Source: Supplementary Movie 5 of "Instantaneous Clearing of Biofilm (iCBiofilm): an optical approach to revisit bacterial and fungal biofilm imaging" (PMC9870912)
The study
The authors make biofilms transparent by soaking them in a medium that matches their refractive index, so that thick biofilms can be imaged through their depth, and adapt this to living bacterial and fungal biofilms using iodixanol as the clearing medium.

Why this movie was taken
It extends the live imaging to a second dye and a faster microscope. Living Staphylococcus epidermidis SE21, a clinical isolate that forms a polysaccharide-dependent biofilm, is stained with MitoTracker Deep Red, a dye that labels living bacteria depending on membrane potential. It was filmed in 3D with the Leica THUNDER system. After a title card there is one 3D view, with axes in µm (about 650 × 650 µm across, z to 120 µm). Colour does not mark different cells or dyes: it follows the printed height scale, from red (0 µm) through yellow and green to blue (120 µm). The printed clock appears to be hours:minutes:seconds and ends at about 24 h; the frame interval and exact iodixanol concentration are not given in the text available.

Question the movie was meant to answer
How does the arrangement of S. epidermidis cells on the glass change over time as a biofilm forms?

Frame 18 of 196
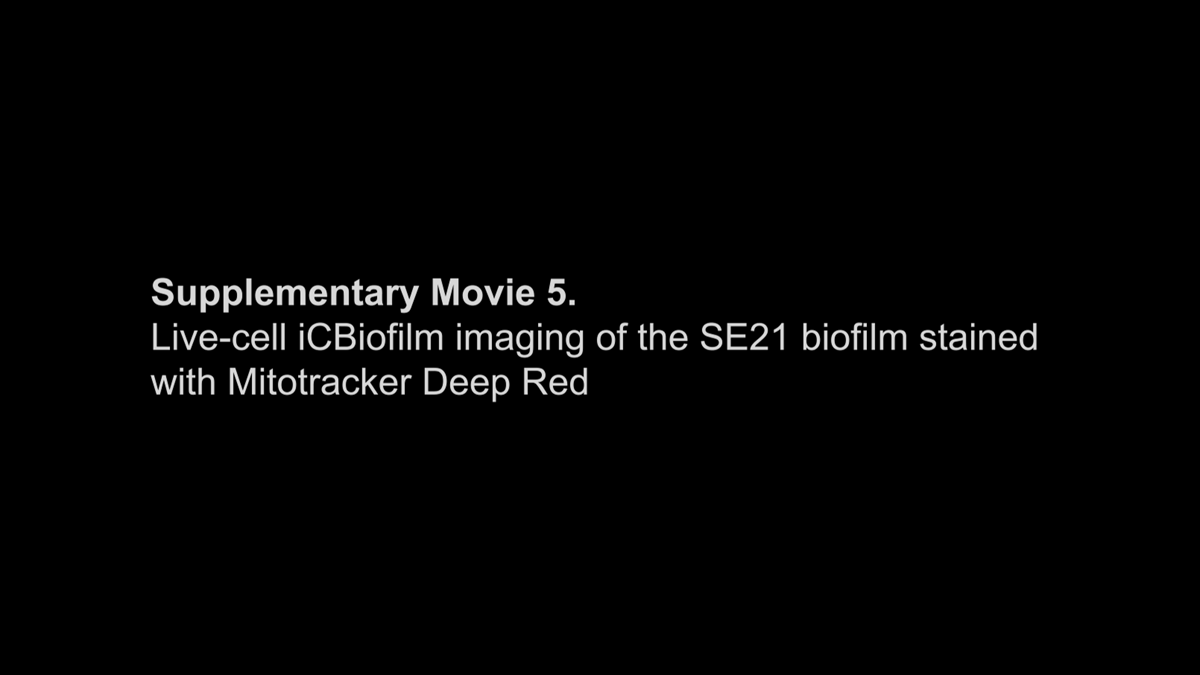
Staphylococcus epidermidis is a non-motile, spherical skin bacterium that becomes a medical problem when it builds biofilms on surfaces such as catheters. In other work, cells first attach to a surface through wall-anchored adhesins and autolysins, then divide and hold their daughters together. In polysaccharide-dependent strains, the class to which the clinical isolate SE21 belongs, the glue is typically PIA, a partly deacetylated and so positively charged poly-N-acetylglucosamine made by the ica-encoded enzymes. Because the cocci cannot swim, a biofilm should thicken mainly through division, cell-to-cell adhesion and settling of cells or clumps from the liquid.

MitoTracker Deep Red reports the bacteria's own membrane potential here, since they have no mitochondria: respiring cells pump protons out, and the negative interior draws in the cationic dye. In halophilic microbes, MitoTracker dyes then appear to anchor to cell proteins and can be passed on through divisions [PMC5803262]. Signal therefore marks cells that were energized when they took up dye, not matrix, and it may outlast a fall in potential; a dark region could be empty, filled with matrix, or occupied by de-energized or poorly stained cells. Iodixanol lets the deep cells be seen while alive, so the movie can ask how they spread over the glass and stack upward over about 24 h.

Only the title card is showing, so no bacteria are visible and the starting state of the population is still unknown.

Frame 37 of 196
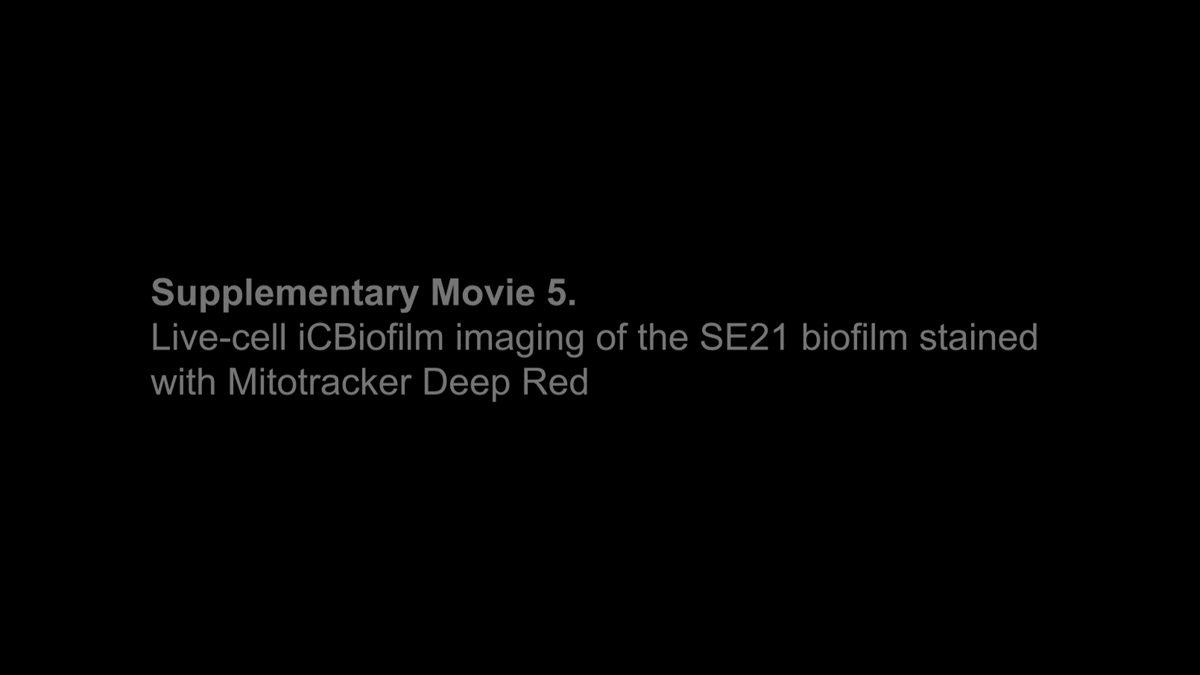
The SE21 bacteria have still not come into view: only the title card is on screen, now fading out, so this stretch carries no information about attachment, division or membrane potential, and no experimental time can be assigned to it.

What the first view of the cells can settle is how the population starts. If the cocci were newly seeded, energized cells should lie as scattered points or small clusters close to the glass, with little signal higher up. If a biofilm was already established, or clumps had settled from the liquid, stained cells should already be stacked some way above the surface. That baseline matters because a later rise in MitoTracker signal could come from more cells or from more dye taken up per cell, whereas new signal at heights that were empty before would argue more strongly for real upward growth or the arrival of cells there.

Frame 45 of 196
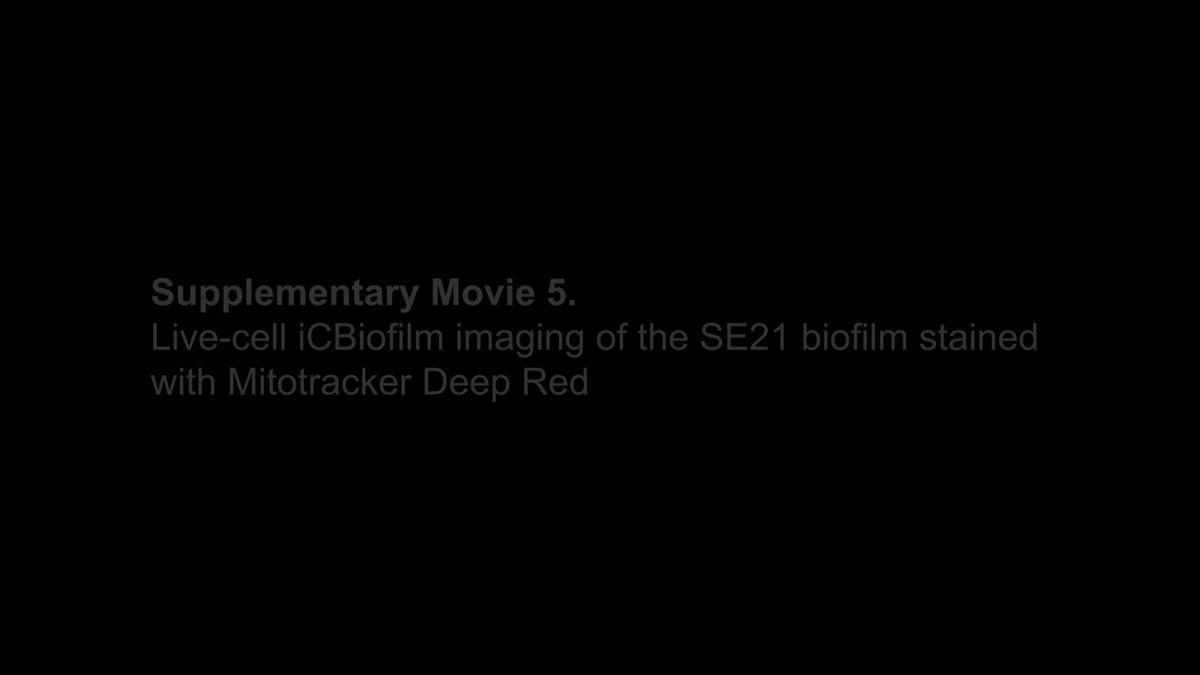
The SE21 bacteria are still out of view: the title card has only faded further, with nothing behind it, so this interval says nothing about cell number, membrane potential or biofilm height. The darkness here is a video fade and should not be read as an absence of energized cells or a loss of MitoTracker signal, and the experimental clock has not yet appeared.

The starting arrangement of the cocci on the glass therefore remains open.

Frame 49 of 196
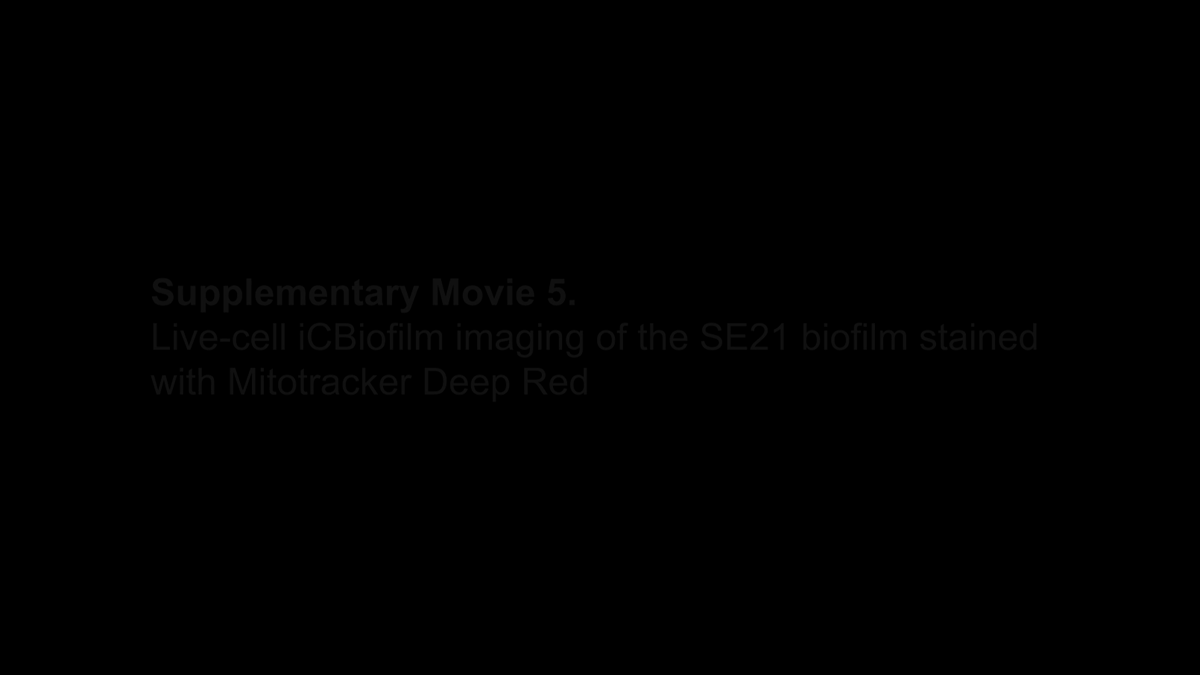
The SE21 bacteria have not yet appeared: the title card has faded almost to black with no stained cells behind it, so this interval adds nothing about how the cocci are arranged, how energized they are or how high they are stacked. No experimental time has passed on a visible clock, and the baseline population on the glass remains unknown.

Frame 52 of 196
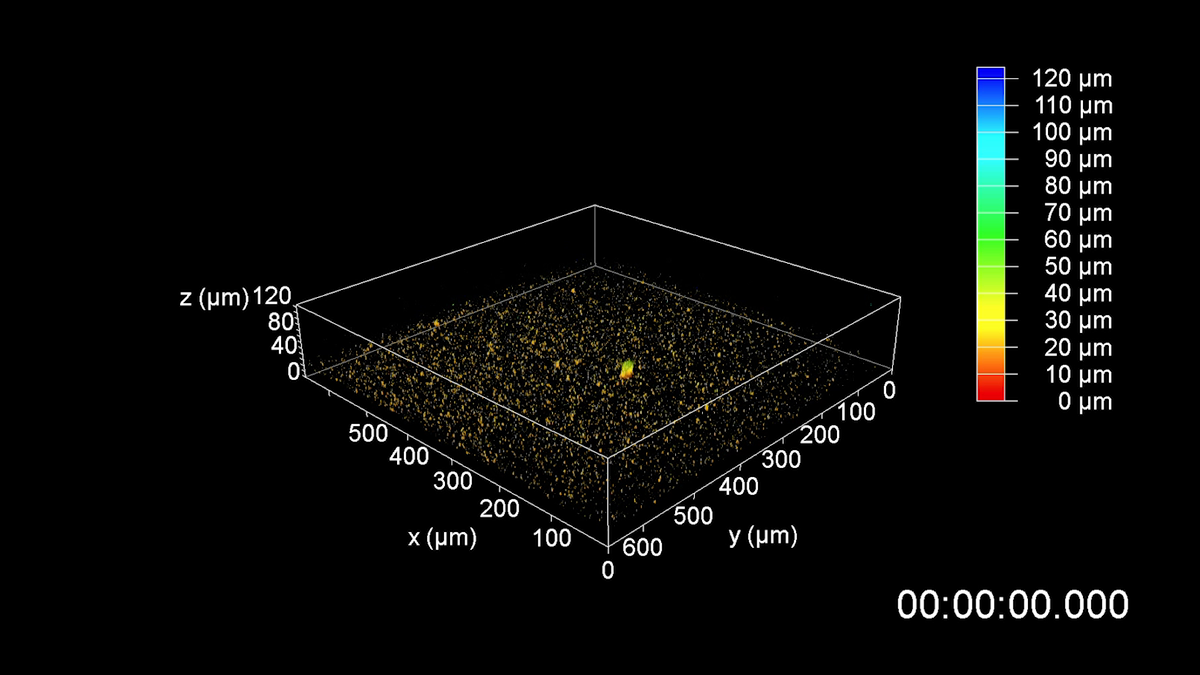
The SE21 population begins as a thin, scattered lawn of energized cocci, the pattern expected of newly attached or settled cells and not of a mature biofilm. At clock zero, roughly two thousand separate MitoTracker-positive points can be distinguished across the field, nearly all at one height near 20 µm on the scale. That shared level is probably the glass itself, with the imaged volume starting below it, so later thickness should be measured from there. The cocci are only about 1 µm across, so each point could be a single cell or a small cluster; dark gaps between them probably remain uncolonized, though unstained cells or matrix cannot be excluded.

One aggregate stands out near the middle, reaching about 40 µm on the scale, or some 20 µm above the lawn. It is too early to have grown here, so it probably arrived as a preformed clump held together by polysaccharide, although widefield blur along z may exaggerate its height.

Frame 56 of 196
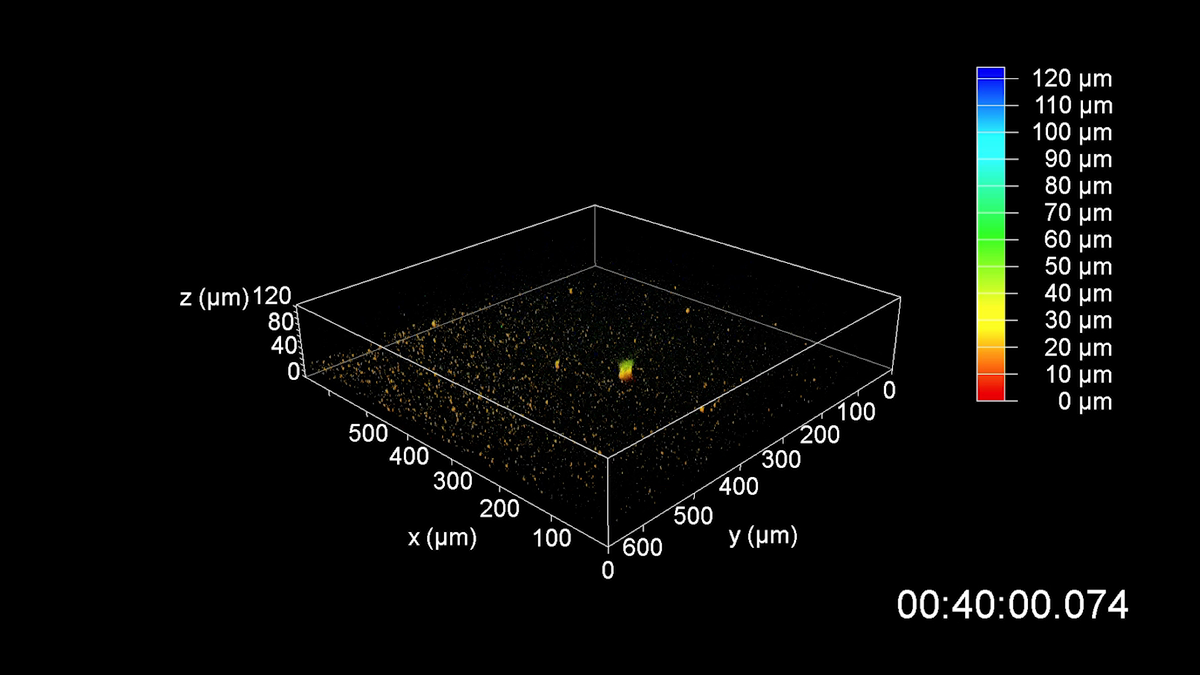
The SE21 lawn first fills in slightly, then loses much of its detectable signal: isolated MitoTracker-positive points are densest at 10 min and thin out progressively, until by 40 min about three quarters of the peak stained area is gone, most strongly at the low-x, low-y side. The early rise could reflect settling or dye uptake. The later loss could mean that weakly attached cocci detach, or that they stay but depolarize or lose dye, perhaps from stress or light exposure. The uneven fading could also come from a slight focus tilt or display scaling, so it is not proof of death.

Larger clusters stay in place, which argues against sideways drift, and the central aggregate brightens while its apparent top rises from about 40 to 45 µm. Its cells probably remain energized and take up more dye; adhesion may help hold them there, but growth is not shown, because a brighter object also blurs further along z. Its signal spreads below the lawn's level, presumably into the glass, which shows that such blur is substantial. No upward growth of the lawn is visible yet.

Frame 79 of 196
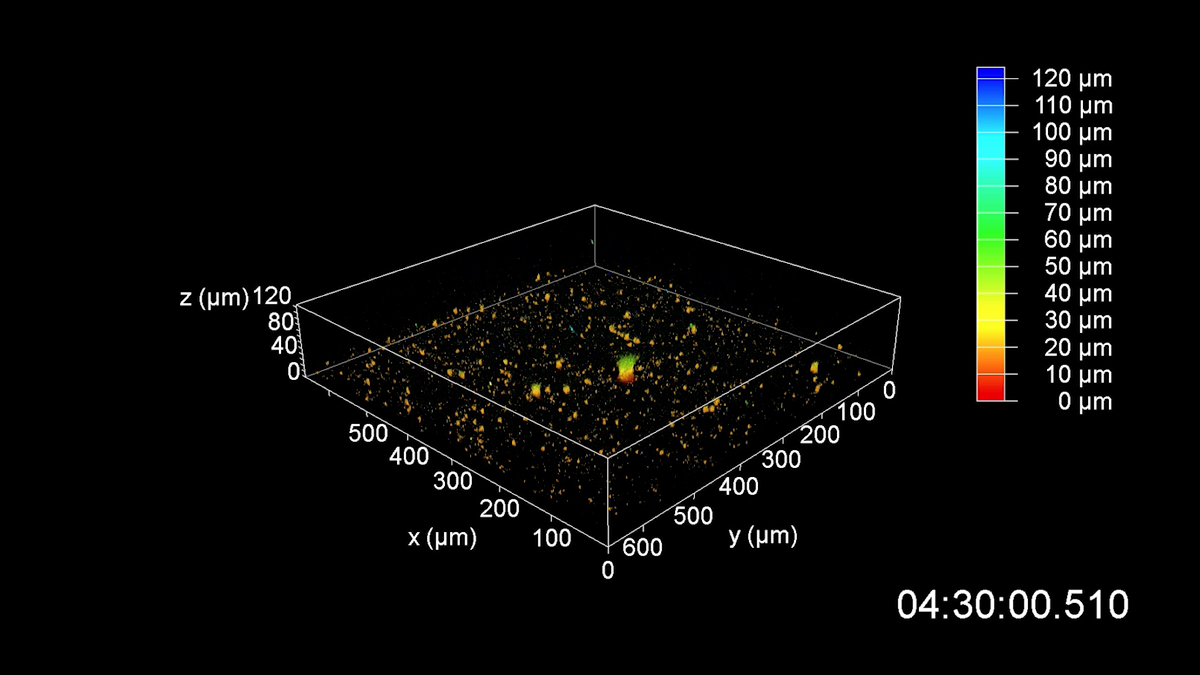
The surviving SE21 cocci appear to leave a quiet phase and begin building microcolonies. Most of the lawn's fading is over by about 1 h and stained area then stays flat; the first clusters brighten from about 2 h, and between 2 h 20 min and 4.5 h larger clusters rise from about 16 to more than 100. Spots enlarging at fixed positions fit a lag followed by clonal division, with daughters held together by adhesins and probably PIA. From about 3 h total stained area grows exponentially, doubling roughly every 65-70 min. That is not a cell-division time, because it includes clusters newly crossing detection and ignores height. Renewed dye uptake could also make existing clusters look larger, and some of the earlier fading may have been dimming rather than detachment.

Arrival contributes too: a clump beside the central aggregate at 1:50 is gone at 2:00, when another of similar size appears about 150 µm away and stays. They may be one clump that landed twice or two different ones. Other stained objects well above the glass last only a single 10-min frame, so they were probably drifting in the liquid. Most colonies remain near 20 µm, with wide gaps between them and little stacking yet.

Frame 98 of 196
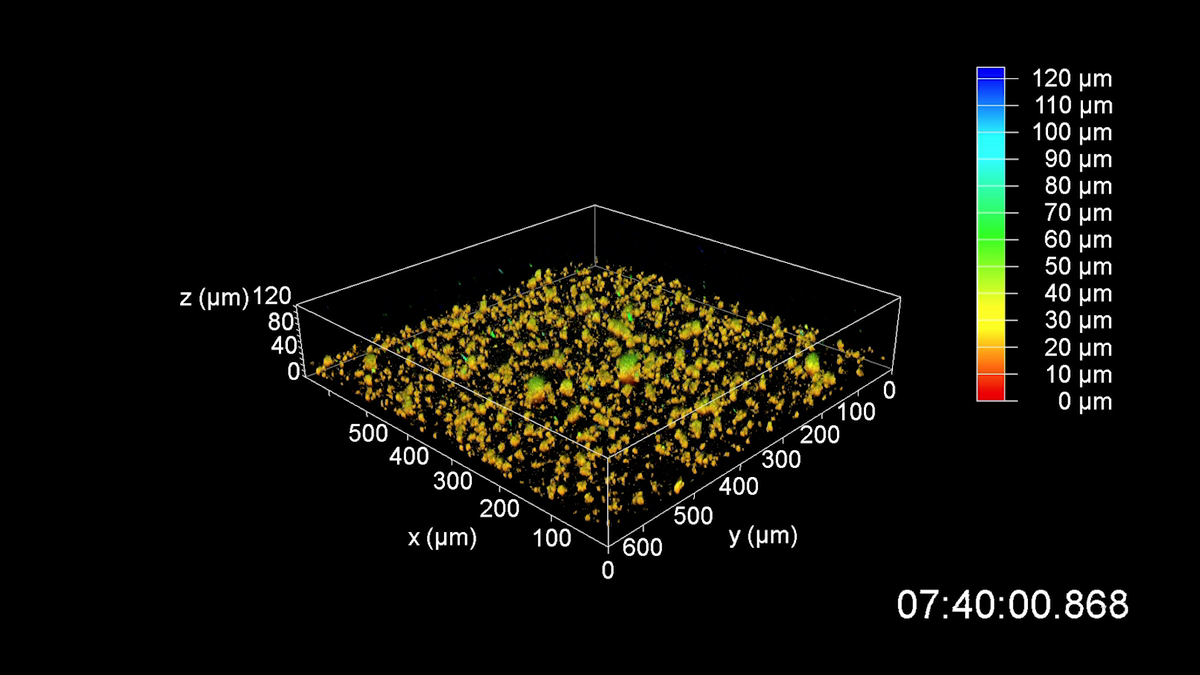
The SE21 microcolonies keep multiplying their stained area at a constant exponential pace, and the lawn is becoming a crowded field of clusters. From 4.5 to about 7.5 h the total MitoTracker-positive area doubles roughly every 65-70 min, so the late burst is the same relative growth acting on a larger population and needs no switch to faster division. Clusters across the glass swell around fixed positions and neighbours begin to touch. Such steady, widespread exponential enlargement fits division with daughters retained, probably by PIA and surface proteins, better than settling alone. Newly detectable clusters and rising dye uptake could still add to it.

Expansion is mainly lateral, with most tops still near 20-30 µm, but larger clusters now rise toward 40-50 µm. The clump that settled near the central aggregate climbs from about 38 to 48 µm, almost matching it, whereas the central aggregate stays near 50 µm. Its interior may be nutrient-limited, though blur makes this uncertain.

Short-lived stained objects above the lawn become commoner after 6 h. They are probably cells or clumps drifting in the liquid, possibly shed by growing colonies and able to seed gaps, but neither detachment nor reattachment can be followed here.

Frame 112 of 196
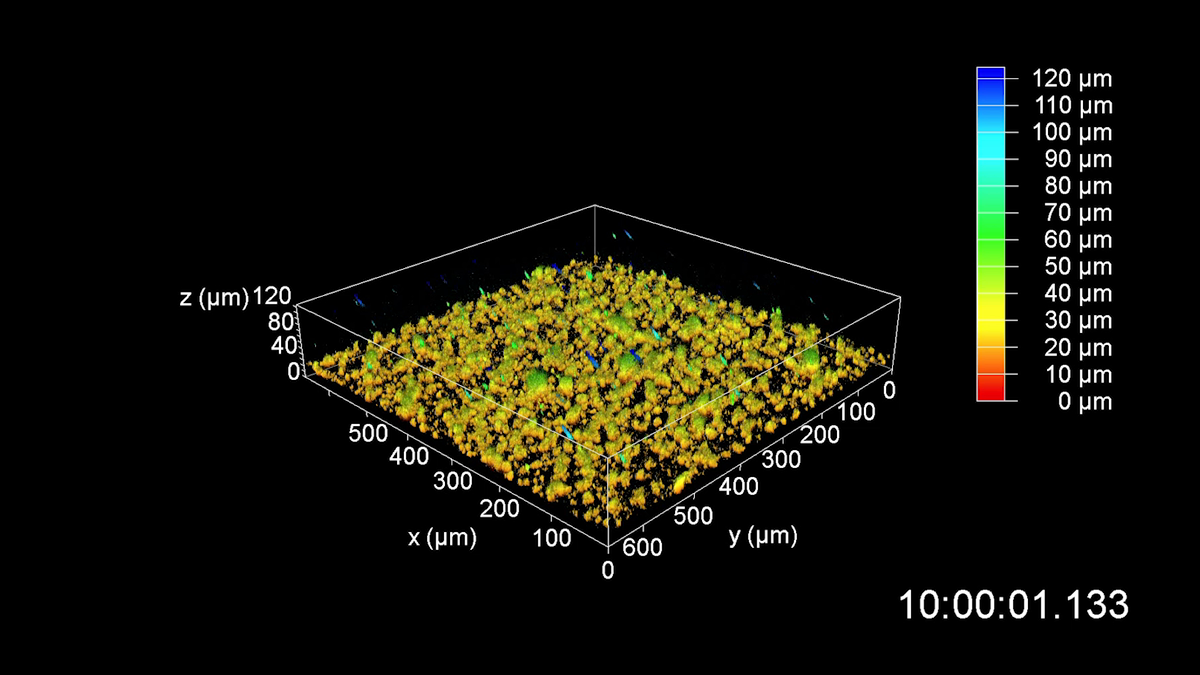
The SE21 microcolonies are merging into a nearly continuous, lumpy layer, and spreading slows as growth at fixed positions uses up the free glass. From 7 h 40 min to 10 h, neighbouring clusters swell until many touch, probably because dividing cocci stay bound by PIA and surface proteins and so push into the same gaps. Stained area now takes nearly 3 h to double, though overlap hides part of the growth. The remaining gaps also gain fine MitoTracker-positive specks, which could be newly settled cells, late-growing residents or cells whose dye signal has risen above detection.

Most colony tops stay below 30 µm, but the tallest tenth of the surface now approaches 40 µm. Large clumps differ: the central aggregate stays near 50 µm, while the clump that settled beside it keeps rising and now equals or slightly exceeds it. Size alone therefore does not set the limit. In Pseudomonas, aggregate interiors grow slowly but their raised tops gain access to resources once neighbours crowd in [PMC4807362], so age, shape or shedding may matter here.

Stained objects above the layer become much more numerous and change from frame to frame, so more energized cells or clumps are probably suspended, whether shed or growing in the liquid. Their shared slanted streaks probably reflect drift during the z scan, not rod-shaped cells.

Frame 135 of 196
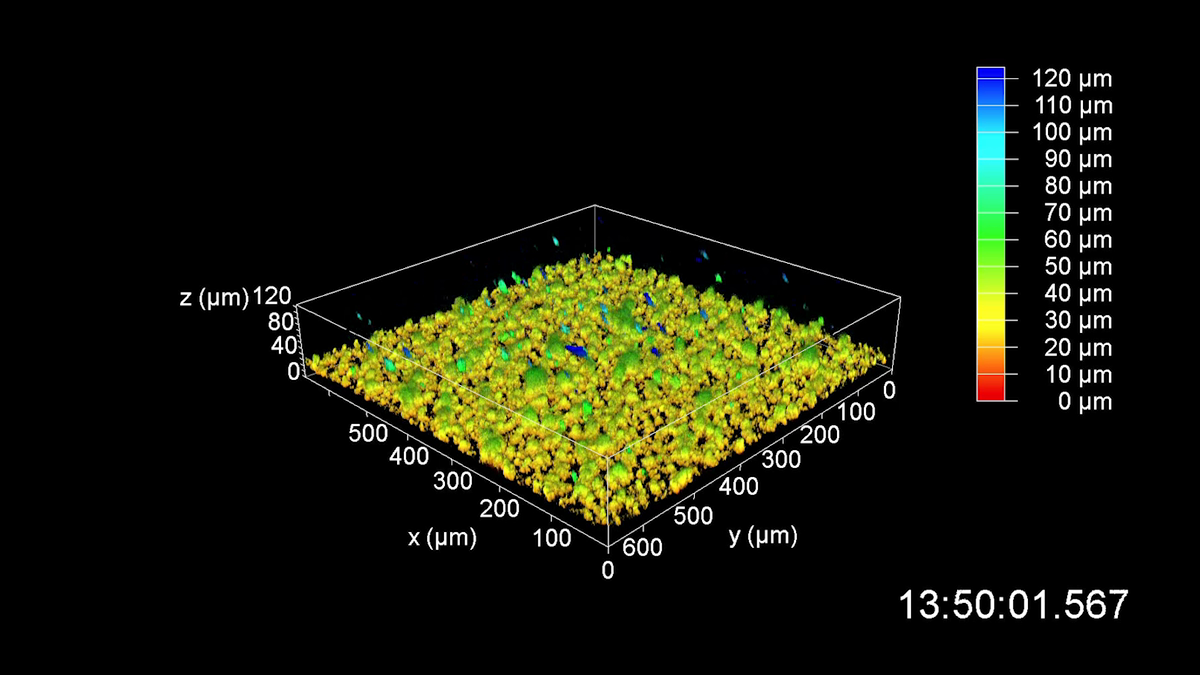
The SE21 biofilm is shifting from spreading over the glass to thickening upward. As neighbouring colonies merge and free glass runs out, daughters held by adhesins and probably PIA can only pile onto existing cells. Between 10 h and 13 h 50 min the typical surface height rises gradually from about 23 to 35 µm, and many more mounds reach 40-50 µm. Established domes persist at the same sites, which favours local growth, although stronger dye signal could contribute. The slow general rise suggests net growth below the earlier pace, perhaps because crowding limits oxygen and nutrients or shedding offsets division; S. epidermidis does grow more slowly at low oxygen [PMC7013028].

One mound beyond the central aggregate behaves differently: a narrow peak rises on it from about 44 to 53 µm between 13:00 and 13:40 and stays. A clump probably lodged there, though fast local growth is possible. The clump that settled at 2 h is now near 56-60 µm, clearly above the central aggregate.

Small dark gaps remain between colonies, so the layer is not sealed. They may be fluid-filled spaces that help nutrients in, but matrix or unstained cells would look the same.

Suspended MitoTracker-positive clumps are most numerous around 12 h, at roughly twice their 10 h count, then stay common without further increase. No mound visibly disappears to supply them, so their origin stays open.

